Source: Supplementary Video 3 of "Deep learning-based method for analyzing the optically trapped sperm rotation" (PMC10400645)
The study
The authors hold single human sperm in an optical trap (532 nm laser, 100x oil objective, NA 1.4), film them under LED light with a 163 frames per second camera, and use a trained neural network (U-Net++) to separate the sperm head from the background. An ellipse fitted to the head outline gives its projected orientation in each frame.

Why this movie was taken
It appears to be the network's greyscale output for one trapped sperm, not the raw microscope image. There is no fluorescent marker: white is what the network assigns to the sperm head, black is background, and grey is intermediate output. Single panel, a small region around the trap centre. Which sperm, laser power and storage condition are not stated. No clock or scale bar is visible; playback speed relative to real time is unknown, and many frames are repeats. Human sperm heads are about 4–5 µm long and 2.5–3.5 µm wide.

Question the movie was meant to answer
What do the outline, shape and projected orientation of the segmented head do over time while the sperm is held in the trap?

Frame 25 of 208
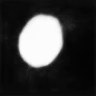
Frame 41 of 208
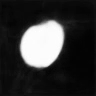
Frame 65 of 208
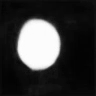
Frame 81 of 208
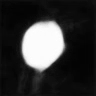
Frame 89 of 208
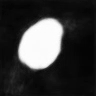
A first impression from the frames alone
Tail visibility and forward surges recur every five distinct images, like a beat, a roll or an alias of either. The tail traces are nearly lost at frames 25, 65, 105, 145 and 185, exactly five distinct images apart. At 105, 145 and 185 the head also jumps toward its acrosomal end, then slides back in the next image as the tail traces return. Five equal gaps are unlikely for unstructured Brownian rocking. The inference is a once-per-cycle out-of-plane flagellar excursion, or a roll of the whole cell, linked to a changing axial push. The displayed images may skip beats, so the true frequency is unknown and the exact five-image spacing may be a sampling effect.

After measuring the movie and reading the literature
Trapped sperm's tail base fades every fifth image
In one sperm held in a laser trap, the base of the tail faded at all five expected moments, every fifth picture; this probably reflects its ordinary beat or roll filmed at too few pictures per second, but its true speed and cause could not be settled.

A live sperm held by its head keeps beating and tends to roll, so its picture should recur with that cycle. Does the tail fade every five distinct images, with a forward jump of the head, and is that such a rhythm? All results concern one sperm in one run.

What could not be tested comes first. The full-rate video is not in the files, there is no usable immotile control, and a substitute test failed: the source paper's full-rate yaw trace of this sperm, digitised by hand, does not recur at the five-image lag (0.01). It may cover another stretch of time.

The fading is seen. The movie has 26 distinct images, each repeated eight times. In the raw movie the five weakest tail images are exactly the five named, with autocorrelation 0.82 at lag five, in both halves. In the wide field they are five of the six weakest; image 7 is equally weak. The tail base blurs or fans while the far tail changes little. A bead, background and a neighbouring turning sperm show no such recurrence. The whole picture recurs only in the second half, and tail-only similarity peaks at lag four.

The surge is weak. The mask shows all three claimed surges, but moves backward at image 8; the raw fit shows clear rise and recoil at two of three. Axial position alone has no five-image period.

The period is inferred. Fig. 2c's labels fit counting repeated frames at 163 per second, so images are about 49 ms apart, and free swimmers agree if the assumed pixel size is right. Five images are then about 245 ms, close to three cycles of the 11.9 Hz peak in Fig. 3c or two of the 8.3 Hz rolling reported for trapped human sperm. Against this, movie yaw shows five images, not 2.5, and Fig. 3c has little power at the other candidate rates.

An ordinary active rhythm is likely (about 85%); that it is an alias is only moderately likely (about 60%), and a true 4 Hz cycle remains possible. Sideways blur and out-of-plane motion cannot be separated. The first reader's beat, roll or alias is thus partly supported; the link to an axial push is not established. Rhythmic turning of trapped sperm is already known, and the source plots rapid yaw without naming a rhythm. The 'inactive' trace in Fig. 3a has steps of about 0.05 s, possibly repeated frames, and needs checking before use as a control.

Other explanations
1. True 4.1 Hz out-of-plane excursion or roll, once per five images (about 25%). For: yaw, lateral position and tail contrast peak near five images. Against: Fig. 3c has R2 0.015 at 4.1 Hz and peaks near 12 Hz. The movie alone cannot decide.
2. Network or compression artefact (under 3%). Against: fading is in raw MOESM3 and wide MOESM2; background has no lag-5 peak; repeat blocks are 8 file frames.
3. Chance: tail under 3% (raw p<0.001, wide scan p=0.0007, both halves), though measures were chosen after seeing the claim. Surge about 35%: image 8 fails in the mask, raw recoil is clear in 2 of 3, p 0.015-0.22 across position measures.
4. Brownian rocking (under 3% for the tail): gives no narrow lag-5 recurrence.
5. Sideways sweep blur rather than out-of-plane motion: open, about 50:50. Fan lines may be motion blur or defocus fringes; a head-fringe test was not significant (p=0.086).
6. Mask shape change exaggerates the surge (about 25%): the raw ring gives smaller movements (r=0.81 with the mask).

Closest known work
Nearest: PMC9790903 (opened by search terms). Optically trapped human sperm roll about the long axis, horizontal ones at 8.3 +/- 0.3 Hz, and tail defocus is used to read out-of-plane orientation. Same: trapped human sperm, rhythmic head turning, tail focus as a cue. Differs: it does not report, in the passages read, tail-base fading in step with a forward head movement; its videos are at 90 or 200 frames per second. What is left as new here is only that possible link, which is not established.
PMC3926395 (opened by search terms): trapped human sperm rotate at a 'beat frequency', 5.6 Hz cut-off. Differs: no axial surge or tail focus in passages read.
PMC10729817 (opened; one methods passage seen): 3D head rotation in free human sperm.
Not opened, abstract opening only: PMC6023239 (mouse sperm, large z excursions each beat cycle, linked head rolling); PMC5680276 (tethered human sperm, beat frequency plus second harmonic).

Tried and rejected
Direct alias test on Fig. 3c: failed (autocorrelation 0.01 at five images; pattern unlike the movie). Power of Fig. 3c at 4.1, 8.15, 16.3, 24.5 Hz: all below 0.03. Period-5 fit to axial position: R2 0.01. Whole-image recurrence in the first half: absent. Tail-only image similarity: lag 4, not 5; other sperm cross the region. Head-fringe defocus test: p=0.086. First raw head centroid: jumped over 10 px, r 0.34 with the mask, event p 0.22; replaced by the ring fit. Automatic alignment of the raw crop to the wide movie failed (scores 0.26-0.42); aligned by eye with a one-image offset. Matching decimated Fig. 3c to movie angles: best r 0.68 among many offsets, not evidence. Tracking of free swimmers gave only short tracks of 3-6 steps. Not possible: full-rate video of this run, coherence spectra, immotile control at equal power, a second trapped sperm.

